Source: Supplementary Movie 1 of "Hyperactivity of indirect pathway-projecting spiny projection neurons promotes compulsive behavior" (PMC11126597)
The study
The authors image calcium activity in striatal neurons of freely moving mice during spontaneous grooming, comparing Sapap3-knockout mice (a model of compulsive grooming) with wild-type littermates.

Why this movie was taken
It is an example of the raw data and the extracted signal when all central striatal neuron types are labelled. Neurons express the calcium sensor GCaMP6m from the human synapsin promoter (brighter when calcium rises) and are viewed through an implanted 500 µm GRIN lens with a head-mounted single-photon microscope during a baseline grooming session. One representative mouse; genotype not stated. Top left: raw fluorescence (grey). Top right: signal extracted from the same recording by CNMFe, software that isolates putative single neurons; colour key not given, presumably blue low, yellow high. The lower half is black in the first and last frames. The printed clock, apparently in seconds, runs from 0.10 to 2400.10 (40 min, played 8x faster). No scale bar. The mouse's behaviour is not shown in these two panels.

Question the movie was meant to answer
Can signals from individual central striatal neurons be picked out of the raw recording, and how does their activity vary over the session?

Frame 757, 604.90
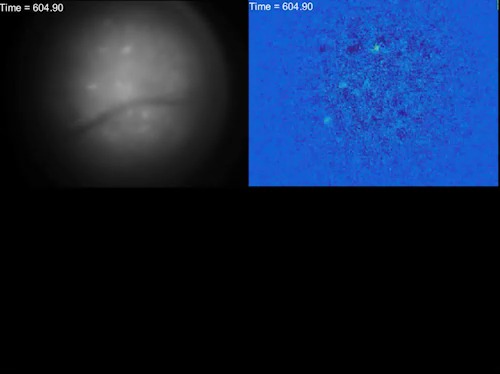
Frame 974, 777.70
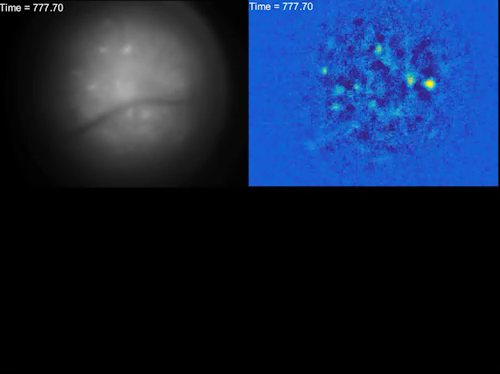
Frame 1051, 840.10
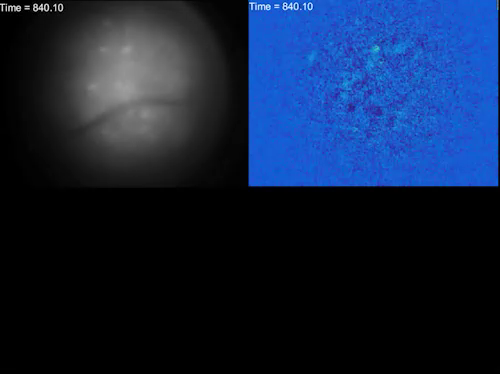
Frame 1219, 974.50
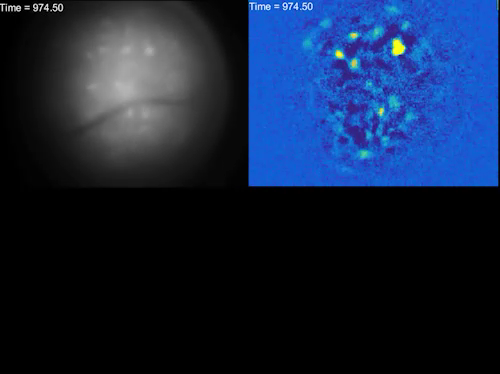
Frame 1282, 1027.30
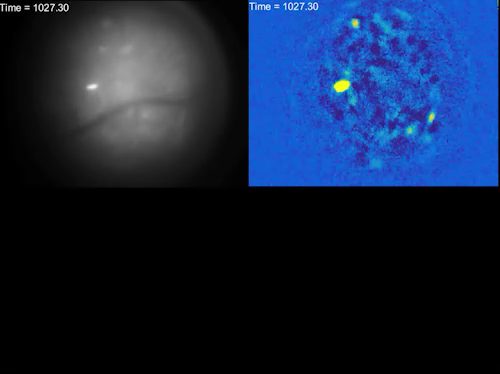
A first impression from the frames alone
A small group of somata with resting glow falls below the background estimate during lulls and becomes active during the long busy period. Seen, aligning close-ups by eye: dark spots recur at the same few places in quiet frames. Both original somata are dark at 1233.7, 1718.5, 2059.3, 2064.1, 2198.5 and 2332.9 s, and at least one at 345.7 and 1579.3 s. The site beside the vessel is dark near 1579 and 2059 s, and the one below the vessel near 1099, 1540.9, 2371 and 2400 s. The same sites carry positive signal at 1852.9 s, and the original pair and the vessel-side cell had signal in 55-65% of samples in the busy period. Dark patches therefore fall on cells also when no strong source is nearby to cause over-subtraction. Inference: these neurons may have appreciable ongoing calcium that moves both up and down, as tonically active cells would, with paired dips reflecting shared withdrawal of drive. Alternatively a static background model fitted to bright resting cells, plus slow bleaching, would give dips late in the session, although the dip at 345.7 s and recovery at 1852.9 s fit that poorly. My earlier notes treated the dark patches only as a software effect.

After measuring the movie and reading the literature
Dark patches are busy cells at rest
The dark spots in the processed movie are mostly frequently active cells seen between their calcium events, because the display's zero lies near each spot's session average, so they are not in themselves evidence of a special tonically active cell type being switched off.

What could not be tested comes first: the movie has no behaviour, cell identity or firing rates, and the authors' fit and display code are not available. The cause of the display's zero, and any role of synaptic drive, are therefore inferred.

The dark patches are real. The cited frames checked out, and all 4 sites are strongly positive at 1852.9 s. They are not invented by the software: plain ROI-minus-annulus traces follow the panel at 4 of 4 named sites (r about 0.8), and raw is lower in dark samples at 33 of 33 sites with reliable raw signal. The reader's main refutation test, a flat raw trace, therefore fails.

Their meaning is more ordinary. The sites that are often dark are those that are often bright: 15 of 15 sites dark in over 30% of samples are above the median in bright frequency. This survives control for resting glow (partial r 0.66; glow itself -0.06), and often-bright pixels are darker than rarely-bright ones in 5 of 5 glow-matched bins. At 31 of 33 reliable sites the panel's zero is nearer the session mean than the floor. Simply subtracting the time mean from the filtered raw movie reproduces the dark map (rho 0.78). The CNMF-E paper defines its constant baseline as such a mean. A busy cell thus rests below zero and looks dark between events; raw traces are positively skewed at 54 of 56 sites.

Some results cut against this. Among rarely bright pixels darkness still rises with glow, from 0.06 to 0.15, and two often-bright sites are almost never dark; one has its zero at its floor, the other between floor and mean. Bleaching adds late darkness at UR. Positive skew would not exclude a tonic cell that also bursts.

The dark-follows-bright pattern repeats in 3 of 3 other movies, including D1-Cre and A2a-Cre, although only 18 of their 153 sites allow a firm raw check; all 18 agree. Lulls are not special: three of four sites are somewhat darker in quiet samples and one in busy samples.

One residue remains in one mouse: UL and UR fluctuate together (raw r 0.67; 0.57 after removing vessel contrast, brightness and shift). They also brighten together above chance, so this is co-activity in general. A sparse-label study found little coordination, but common tuning, shared cell type or incomplete correction cannot be separated.

None of the five main figures or the passages read discusses the dark patches. Observation confirmed; real up-and-down signals, but tonic withdrawal is unsupported.

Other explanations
1. Tonically active cells withdrawn from drive: 0.06. For: real raw dips; UL-UR co-darkness 28.5% of samples v 18.7% expected (null 16.3-21.4%); correlation persists with bright samples excluded (0.34) and in raw within joint dark samples (0.50, n=143). Against: positive skew; activity rather than glow is the main predictor; same pattern in D1-Cre, A2a-Cre and GPe-projecting recordings. Firing rate, cell identity and drive cannot be tested here. PMC6338468 reports bursts but not tonic firing visible endoscopically.
2. Static background plus bleaching: contributor. UR dark 72% in the last fifth v 28-47% earlier and raw p10 falls 17.4 to 13.1; UL raw p10 barely changes (11.6 to 11.3).
3. Over-subtraction beside strong sources: possible in crowded frames, not quantified separately; does not explain site-specific darkness in very quiet frames mirrored in raw.
4. Shared focus, brightness or motion changes: contributor. Raw traces correlate with vessel contrast (-0.37 to -0.48 at the four sites) and global brightness (0.26 to 0.50); after regression UL-UR stays 0.57 raw, 0.53 panel, but UL-below-vessel falls to 0.17 raw.
5. Pixel noise or compression: rejected for the named sites.

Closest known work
PMC5871355 (opened), CNMF-E method, nearest. Same: the constant baseline is the time mean of the movie minus fitted neurons, which predicts negative rest where activity is not fully fitted. Differs: passages read do not describe dark spots over busy cells. Left as new: only the demonstration in these movies.
PMC6338468 (opened), cholinergic interneurons. Same: endoscopic imaging in freely moving mouse striatum, collective activity. Differs: identified cells, field-wide neuropil bursts; tonic firing reported not visible.
PMC11057506 (opened), sparse SPN/PV imaging. Same: CNMF-E and pairwise correlations. Differs: low, distance-independent correlations, little coordination.
PMC11156588 (title and opening only): PV interneurons in Sapap3 grooming.

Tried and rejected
First raw/panel split sliced time instead of rows, discarded and redone (9); a check stopped on a print error, rerun (14). Earlier zero-placement test used all 56 sites, where weak raw agreement pulls the answer towards the mean; redone on 33 reliable sites with a second method (34). Resting glow as main driver: rejected, though a small effect remains (15, 34). Darkness confined to lulls: rejected (15). Focus, brightness and motion as the whole of UL-UR coupling: rejected (20). Local optical spread: displaced ROIs near zero (25). Could not be run: CNMFe refit, 10 Hz traces, behaviour alignment, cell identity. Limits: 8-bit compressed video, one sample per 4.8 s, clipped colours.

